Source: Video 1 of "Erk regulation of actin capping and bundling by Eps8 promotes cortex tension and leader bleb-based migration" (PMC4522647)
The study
The authors use live confocal imaging, atomic force microscopy, protein depletion and targeted mutants to ask whether Eps8, a protein that bundles and caps actin filaments and is a target of the kinase Erk, affects the actin cortex, shape and movement of human cancer cells. The main cells are A375 melanoma cells, which carry the B-Raf V600E mutation that activates the Raf/MEK/Erk pathway.

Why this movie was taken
It compares the same cell line in three physical settings. Left, 'Fibronectin + glass': glass coated with human plasma fibronectin, which allows adhesion. Middle, 'Glass alone': uncoated glass, a non-adhesive setting. Right, 'Under agarose': confined between uncoated glass and an agar pad. All cells express Emerald-tagged mouse Eps8, shown in greyscale (brighter means more tagged protein). Each panel is a spinning disk confocal time-lapse of the central Z-plane. The printed clock runs from 0 to 300 s over 61 frames, so about 5 s per frame. Scale bar 5 µm.

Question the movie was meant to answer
How do cell shape, the behaviour of the cell edge and the distribution of Eps8 compare among the three settings over time?

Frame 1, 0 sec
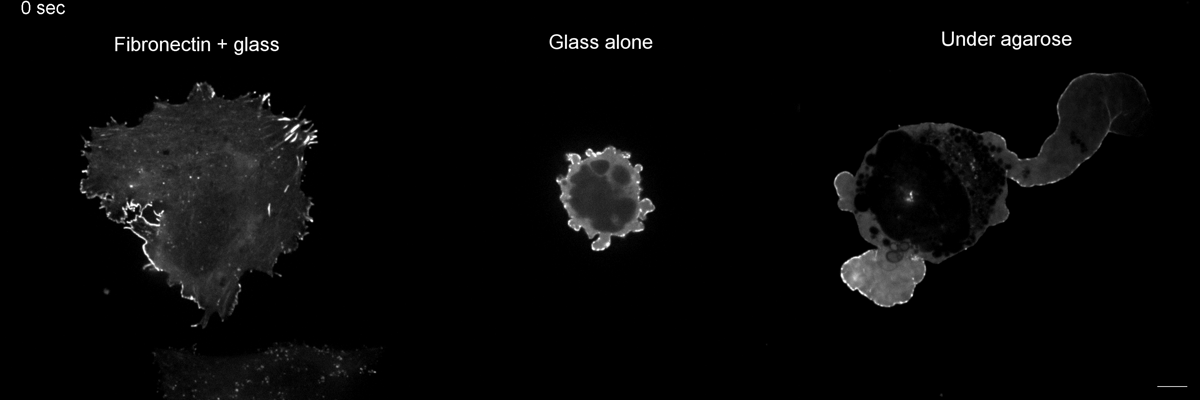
These A375 melanoma cells shape their edge with an actin cortex, a thin filament mesh under the membrane that myosin II puts under tension. When adhesions anchor actin, polymerisation can push out lamellipodia and filopodia. Without anchorage, contraction pressurises the cytoplasm, and membrane that detaches from the cortex, or lies over a cortical break, swells into a bleb; a new cortex then normally assembles and may retract it. Eps8 caps and bundles actin filaments, so tagged Eps8 should report where such actin is organised, and the movie tests how adhesion and confinement redirect it.

On fibronectin, the cell is spread, with Eps8 in spikes and ruffle-like folds at its margin and in faint fibres across its body. On bare glass, the cell is round and studded with small blebs, many rimmed by Eps8. Under agarose, the flattened cell carries large blebs and one long, bleb-like extension. Eps8 forms a beaded rim around these protrusions but is sparse along most of the cell body, suggesting cortex has already built up in the blebs. A line of Eps8 crosses the extension near its dimmer end, possibly an old cortex that the membrane has outgrown. The large dark interior is probably the nucleus, which largely excludes Eps8. Whether each bleb is growing or retracting cannot be judged yet.

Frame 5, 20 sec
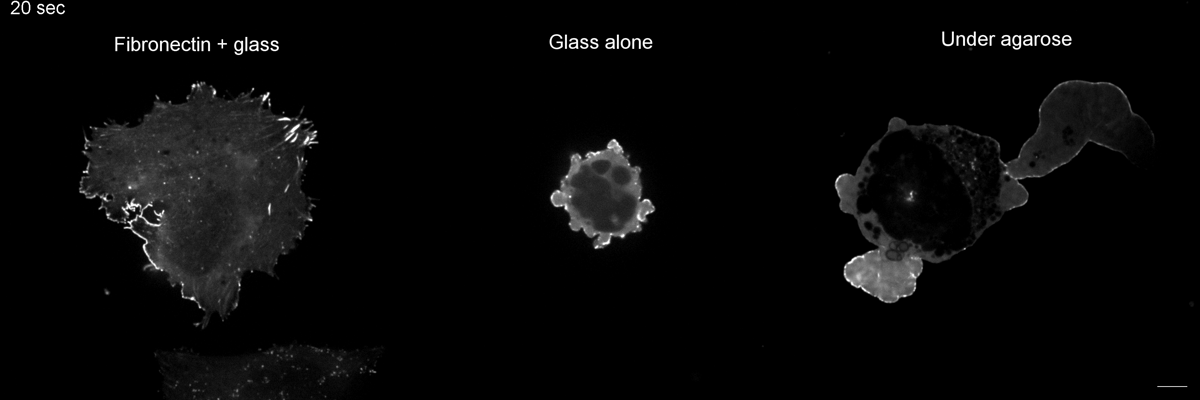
The confined cell is running the whole bleb cycle. Between the 5 and 10 s frames, a smooth bleb swells from the body beside the neck of the long extension, filled with cytoplasm but almost without an Eps8 rim. Bright Eps8 patches line its edge by 20 s, consistent with membrane separating first and actin cortex rebuilding within about 10 s. A smaller bleb follows elsewhere on the body by 15 s. The large Eps8-rich bleb shrinks slightly and its outline becomes more scalloped, so it appears to be retracting, probably pulled by myosin II on its rebuilt cortex.

The long extension moves differently. Its Eps8-rimmed wall slides back toward the body at roughly 10 µm/min, bumps and bends included, while a dim, thinly rimmed lobe swells at its far end beyond the fading Eps8 line. That pairing fits fresh membrane bulging past an older cortex that is being dismantled, with newer cortex carried rearward. Known A375 'leader blebs' carry such a cortical flow from tip to neck (PMC8253594). Here Eps8 gathers at the tightening neck, where the moving wall arrives.

On bare glass, a new bleb emerges by 10 s and is brightly rimmed by 20 s, while others change shape. The fibronectin cell barely changes, as expected if adhesions stabilise its edge.

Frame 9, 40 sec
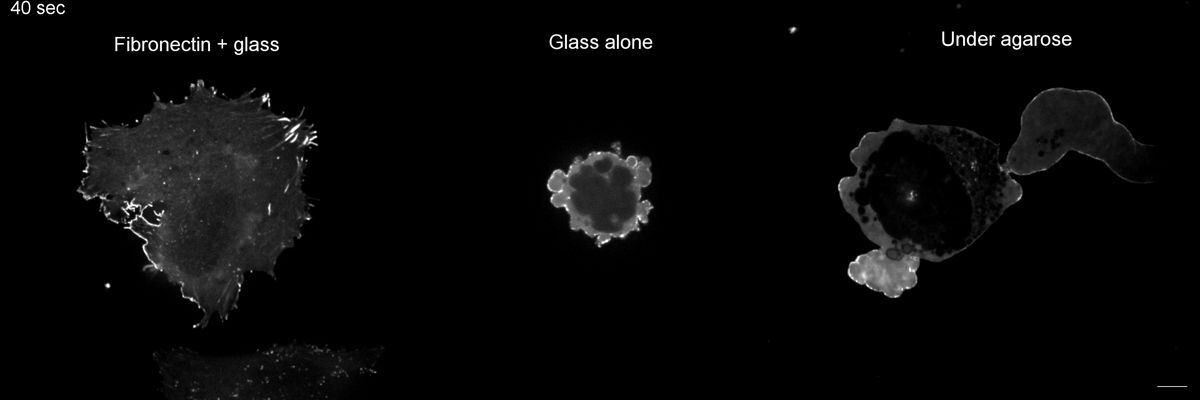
The unanchored cell on bare glass now shows the bleb cycle clearly, with new blebs starting as old ones shrink. At 25 s a smooth bleb swells beside an older rimmed one, holding cytoplasmic Eps8 but no rim. By 30 s it is larger and outlined by Eps8, and the rim then brightens. A small bleb on the opposite side goes from bare to ringed between 30 and 35 s, and more blebs appear beside it by 40 s, perhaps because the first weakened nearby membrane-cortex attachment. Eps8 can therefore return within about 5 s, faster than the earlier 10 s estimate, probably with new actin. Older blebs are crumpled and shrinking, as expected if myosin II pulls on the rebuilt cortex.

The confined cell adds another bleb from 25 s, rimmed by 40 s, while its large Eps8-rich bleb keeps shrinking. In the long extension, the wall keeps sliding toward the body at about 10 µm/min, so the slim stretch next to the neck is used up and the wide bend behind it moves in to become the base. The neck itself stays narrow and rich in Eps8, as if cortex is compacted or taken apart there. The fibronectin cell keeps its shape, with only minor changes in edge spikes.

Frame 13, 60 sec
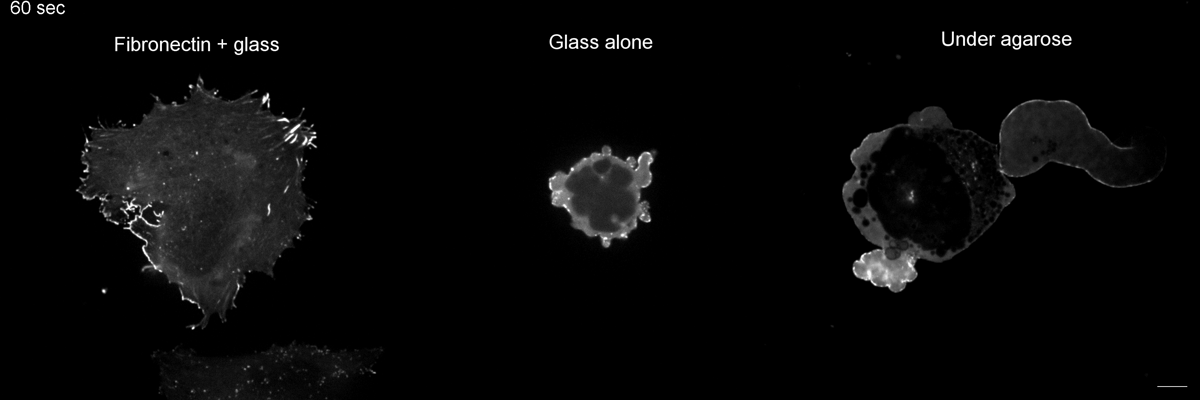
The confined cell completes one bleb cycle while starting another. The bleb that swelled beside the neck early on has now sunk almost flat into the body and its Eps8 rim has dimmed, giving a lifetime of roughly 50 s, far longer than its inflation. On another side of the body, a small bulge at 55 s becomes a broad, two-lobed bleb by 60 s. It contains cytoplasmic Eps8 but almost no rim, so pressure has probably pushed membrane out faster than cortex can assemble.

The large Eps8-rich bleb has lost over a third of its area since the start, and its interior brightens, perhaps because contraction expels fluid while actin-bound Eps8 stays behind. The long extension remains pinched at its neck as its wall continues rearward at roughly 11 µm/min, bringing the wide former bend up against the body. Small Eps8-excluding bodies inside it, probably vesicles or lipid droplets, drift back only about half as fast, so the cytoplasm lags behind the cortex. The far end bends and gains a clearer rim, suggesting cortex is building on the membrane that bulged there earlier.

On bare glass, one bleb lengthens from 45 s into a rimmed, finger-like protrusion, probably by new bulging from an older bleb. The fibronectin cell holds its outline.

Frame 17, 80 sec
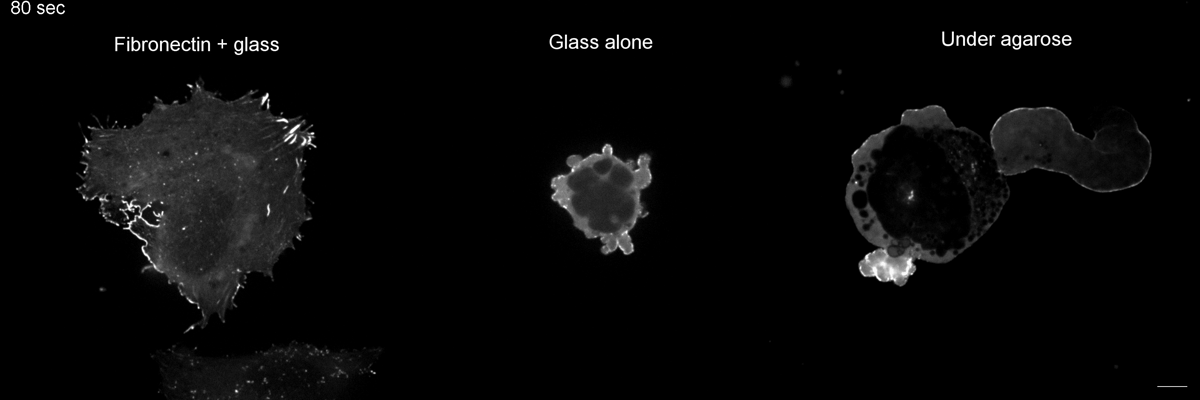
The confined cell is now stabilising its newest bleb by rebuilding a cortex. The two-lobed bleb, nearly rimless at 60 s, broadens slightly by 65 s as Eps8 patches appear at its edge. The rim then brightens while the bleb holds its size through 80 s. Expansion therefore slows as Eps8 arrives, consistent with new actin resisting pressure, though falling pressure could also contribute. It has not yet retracted.

The older Eps8-rich bleb keeps contracting, and Eps8 gathers into bright seams between its lobes, probably where shrinking cortex folds together. In the long extension, the recently rimmed far end is itself carried back toward the body at about 9 µm/min, curling as it goes. A dim, thinly outlined lobe bulges beyond it, with a line of Eps8 marking the boundary, just as at the start of the movie. The extension thus seems to grow stepwise at its tip, each new lobe leaving an older cortex behind that then joins the rearward flow.

On bare glass, a smooth bleb appears at 65 s, elongates by 70 s and has a neighbour by 80 s, while blebs elsewhere shrink. The fibronectin cell keeps its outline, but one Eps8-bright spike at its narrow end has lengthened to about 4 µm, so anchored actin can still push out a filopodium-like process.

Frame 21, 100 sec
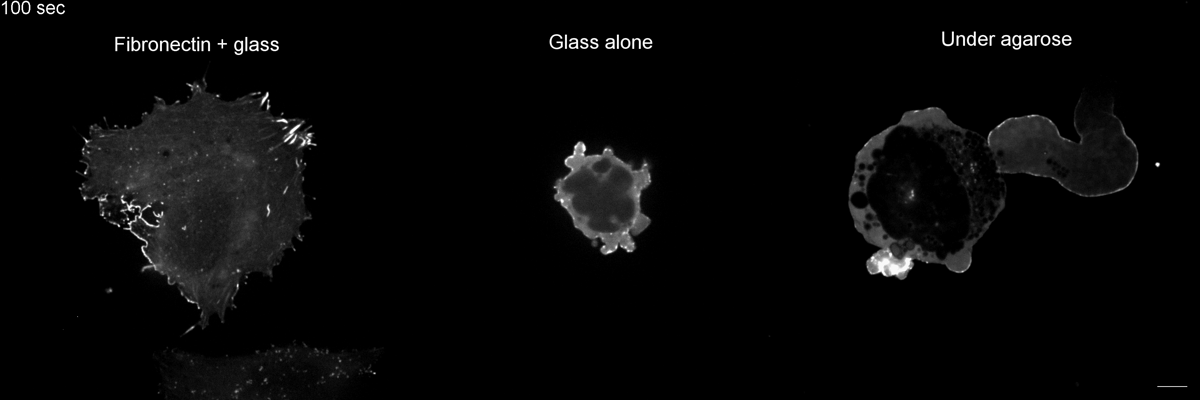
The confined cell starts another bleb while the cortex and cytoplasm of its long extension move in opposite directions. Between 80 and 85 s, a smooth, rimless bleb pops out near the shrinking Eps8-rich one. It enlarges by 90 s with a thin Eps8 rim, then barely grows as the rim strengthens, again linking cortex assembly to the end of expansion. The two-lobed bleb persists with its patchy rim, so it remains stable rather than clearly retracting. The oldest bleb compacts further as its Eps8 concentrates.

The extension's rimmed wall continues toward the body at about 7-8 µm/min, and its base becomes smaller as wall is lost at the neck. Inside, the cluster of small Eps8-excluding bodies moves nearly 4 µm the other way, away from the neck. The dim tip lobe becomes longer and more openly continuous with the rest, favouring fresh bulging over a focal shift. Cortex drawn to a contractile neck while fluid is displaced toward a weaker tip could explain both movements.

On bare glass, one bleb lengthens by 90 s and a smooth, rimless bleb appears at 100 s. The fibronectin cell's outline stays essentially unchanged.

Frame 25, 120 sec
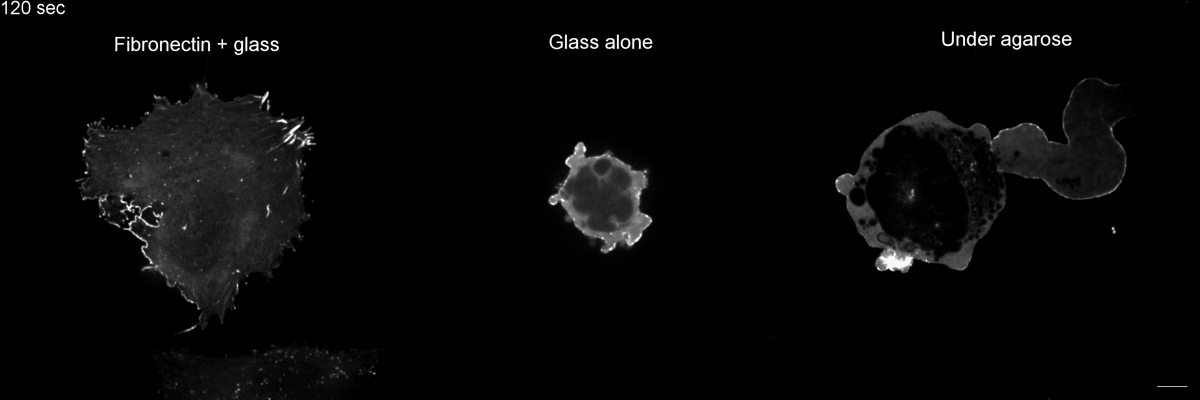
The confined cell starts two new blebs while older ones retract, so its cortex is failing and recovering at several sites independently. At 105 s, small smooth blebs appear beside the extension's neck and on the opposite side of the body. Both swell by 110 s with little Eps8 rim. The far-side bleb then stops growing and its rim brightens by 120 s, whereas the one near the neck gains only a thin, patchy rim, so cortex recovery varies between blebs. The two-lobed bleb now sinks toward the body about a minute after forming, and the bleb born at 85 s becomes angular and broad-based, as if its rebuilt cortex is pulling it in. The oldest bleb compacts further.

The extension's basal lobe shrinks as its wall keeps moving into the neck, now at about 6 µm/min. Cytoplasm still goes outward: the cluster of Eps8-excluding bodies advances about 3 µm, and a larger one that entered from the body follows it. The tip lobe gains a rim, and by 120 s another dim bulge has opened beyond it with an Eps8 line across its root, a further step of the same tip growth.

On bare glass, the bleb seen smooth at 100 s has gained Eps8, and another appears by 115 s. The fibronectin cell keeps its shape.

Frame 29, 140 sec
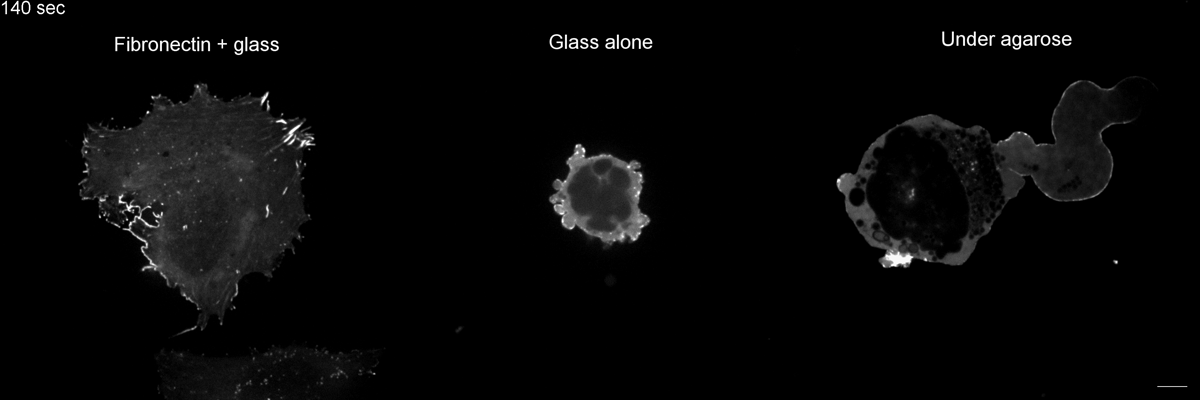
The confined cell keeps sending cytoplasm into its long extension while its body releases pressure through a new bleb. Small Eps8-excluding bodies just inside the neck, including the larger one, move nearly 4 µm outward along the base, so the neck is narrow but still open to the body. The Eps8-rimmed wall moves the opposite way at about 6 µm/min, and the basal lobe shrinks as it reaches the junction. The dim bulge beyond the tip meanwhile gains a thin rim and rounds out. The combined picture is cortex flowing rearward and ending at the neck while fluid moves tipward.

Below the neck, a slight bulge becomes a smooth knob by 135 s, then spreads by 140 s into the corner between body and extension, with almost no Eps8 rim. Its base widens along the body, suggesting membrane is peeling off the cortex. Meanwhile, the small bleb above the neck flattens, the angular bleb sinks into the body, and the Eps8-rich bleb compacts further.

On bare glass, elongated blebs shorten as small new ones form. The fibronectin cell's outline remains stable.

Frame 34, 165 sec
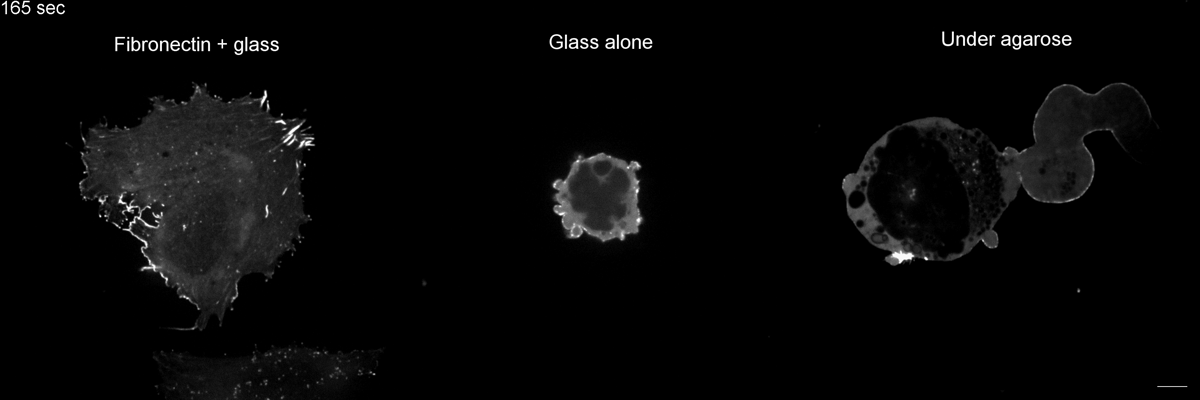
The confined cell draws the next section of its long extension into the neck while its body opens another bleb. The basal pouch, capped by Eps8, is used up as the rounder bulb beyond it slides toward the body at about 7 µm/min. The Eps8-excluding bodies inside stay almost in place relative to the body, so the wall passes over them and they end up within the arriving bulb. At the other end, the newest tip lobe gains a rim and a fresh dim end opens beyond it, hooking the tip further round. Cortex thus follows the advancing tip, then travels back. The bleb in the corner below the neck subsides without gaining a strong rim, so falling local pressure may have helped.

Lower on the body, a narrow-necked, rimless bleb emerges between 150 and 155 s. It is partly rimmed by 160 s and brighter by 165 s, having grown little since. The Eps8-rich bleb collapses into a compact mass with short spikes, possibly bundled actin or folded cortex.

On bare glass, the elongated blebs retract, leaving shorter ones. The fibronectin cell keeps its overall shape, while its one filopodium-like process lengthens further, to about 6-7 µm.

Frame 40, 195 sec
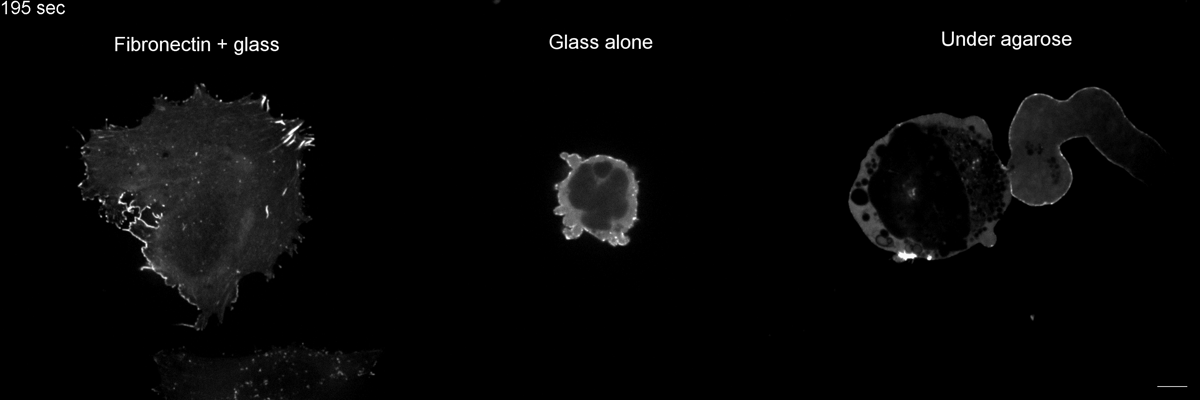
The confined cell has now taken the whole basal pouch of its extension into the neck, and the bulb behind it has arrived at the body. The pouch disappears by about 190 s, leaving an Eps8-lined edge at the junction; whether an opening remains is unclear in this plane. The inner corner that lay near the curled tip at 80 s has travelled about 15 µm to this junction, so wall formed at the tip is carried the length of the extension. The flow runs at about 8-9 µm/min. The Eps8-excluding bodies are carried back more slowly and shift into the part of the bulb nearer the tip, while the dim hooked end reaches farther out. Rearward cortex flow, new membrane at the tip and lagging cytoplasm thus coexist.

The body meanwhile opens a small bleb on its shoulder near the extension at 175 s. It broadens sharply by 180 s and then largely stops, although its Eps8 rim remains faint, so falling pressure may limit it as much as new cortex. The narrow-necked bleb shortens onto a widening base as it retracts.

On bare glass, blebs emerge at 180 and 190 s, the second lengthening by 195 s. The fibronectin cell's outline stays stable.

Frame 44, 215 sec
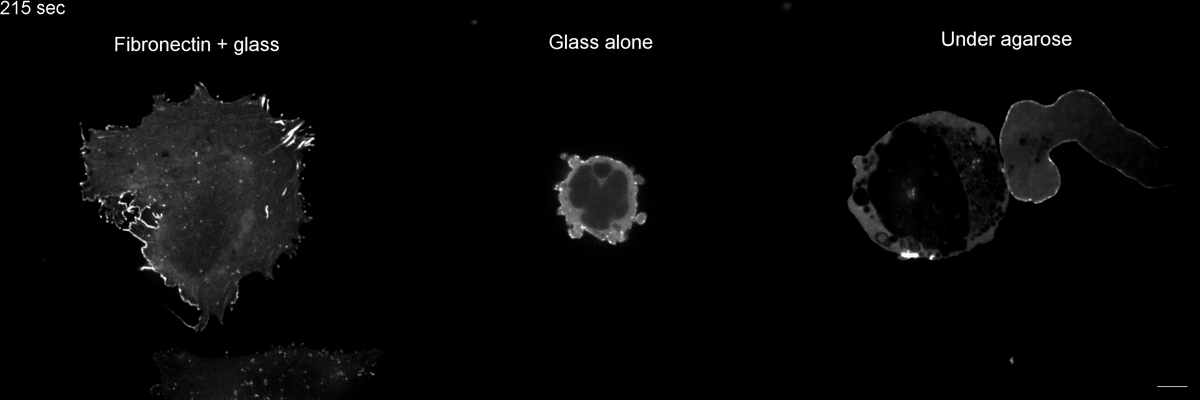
The confined cell keeps drawing the wall of its extension to the neck, while the body loses two blebs and opens another. The lower part of the Eps8-rimmed bulb narrows as it slides against the body at about 6 µm/min, slower than before, and the next bend of the extension approaches behind it. The small Eps8-excluding bodies move out of the bulb into the stretch just tipward, and the dimmer tip lobe reaches farther. Cortex therefore still goes rearward while cytoplasm shifts toward the tip.

On the body, the shoulder bleb flattens although it never gained a strong Eps8 rim. This fits a fall in local pressure, or retraction by a cortex too sparse to detect. The narrow-necked bleb also sinks almost flush. On the side away from the extension, a small bare bleb appears at 200 s and is partly rimmed by 205-215 s.

On bare glass, a bleb emerges at 210 s and enlarges by 215 s. The fibronectin cell keeps its bright Eps8 spikes and branched folds in place, as expected for an anchored edge; only its long filopodium-like process swings freely, as if it is not attached to the substrate.

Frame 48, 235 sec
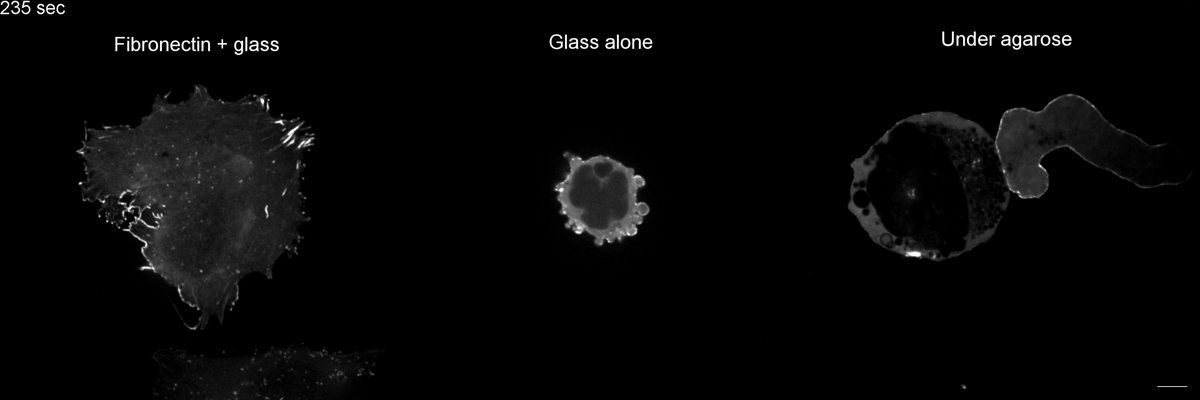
The confined cell has gone quiet on its body while its long extension keeps turning over. The bulb beside the body, still rimmed by Eps8, narrows steadily as its wall reaches the neck, but the rearward flow has slowed to about 5 µm/min, roughly half its early speed. The small Eps8-excluding bodies remain visible as a cluster and move about 3 µm out of the bulb toward the tip, so the interior still travels against the cortex. At the far end, a faint, rounded lobe closes off the previously open-looking tip by about 230 s, a modest bulge rather than sudden ballooning.

On the body, the small bleb opposite the extension sinks to a low, pointed bump about 30 s after appearing, and no large bleb replaces it. Pressure may be lower, or the body's cortex may be better attached for now.

On bare glass, blebbing continues: a cluster crowds one side by 225–230 s, and most have Eps8-rich rims by 235 s. The fibronectin cell's spikes and branched folds stay in place, consistent with adhesions holding its edge.

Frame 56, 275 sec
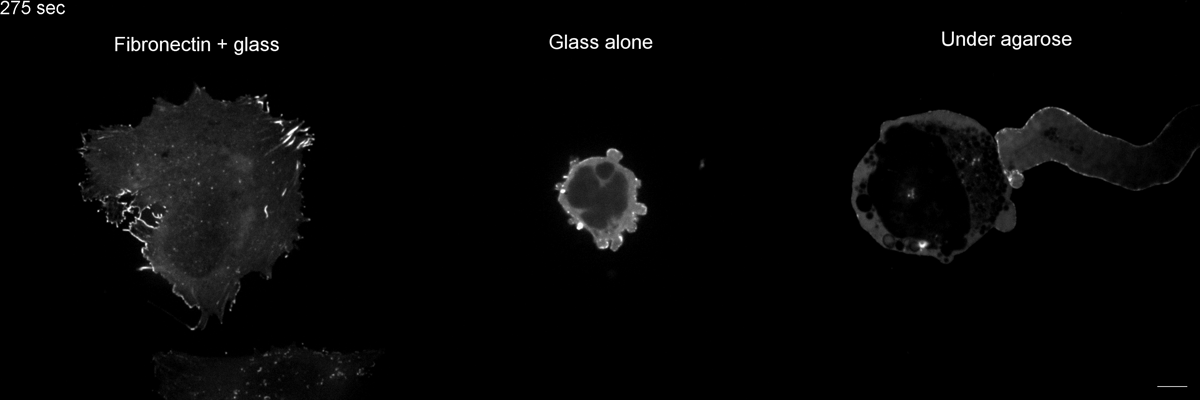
The confined cell's body is blebbing again after its quiet spell, so the lull was temporary. A small bleb on the side opposite the extension appears from 240 s and has mostly flattened by 275 s. Below the extension, a slight bump at 255 s becomes a smooth bleb by 260 s and enlarges until 270 s. It then nearly stops with only a faint Eps8 rim, so local pressure may have dropped before much cortex formed. Another small bleb opens on the underside by 275 s.

In the extension, the lower bulb collapses against the neck into a small knob strongly rimmed with Eps8, as expected if cortex arriving there is compacted faster than it is dismantled. The wall behind it keeps flowing rearward at about 5 µm/min. The cluster of Eps8-excluding bodies lies farther along, and the tip bends upward and leaves the field at about 250 s, so its later growth cannot be judged. The compact Eps8 mass left by the oldest bleb shrinks, rounds up and shifts inward, perhaps as its actin detaches from the membrane and disassembles.

On bare glass, a new bleb forms by 245 s and persists. The fibronectin cell remains stable apart from its long filopodium-like process, which thins and then shortens.

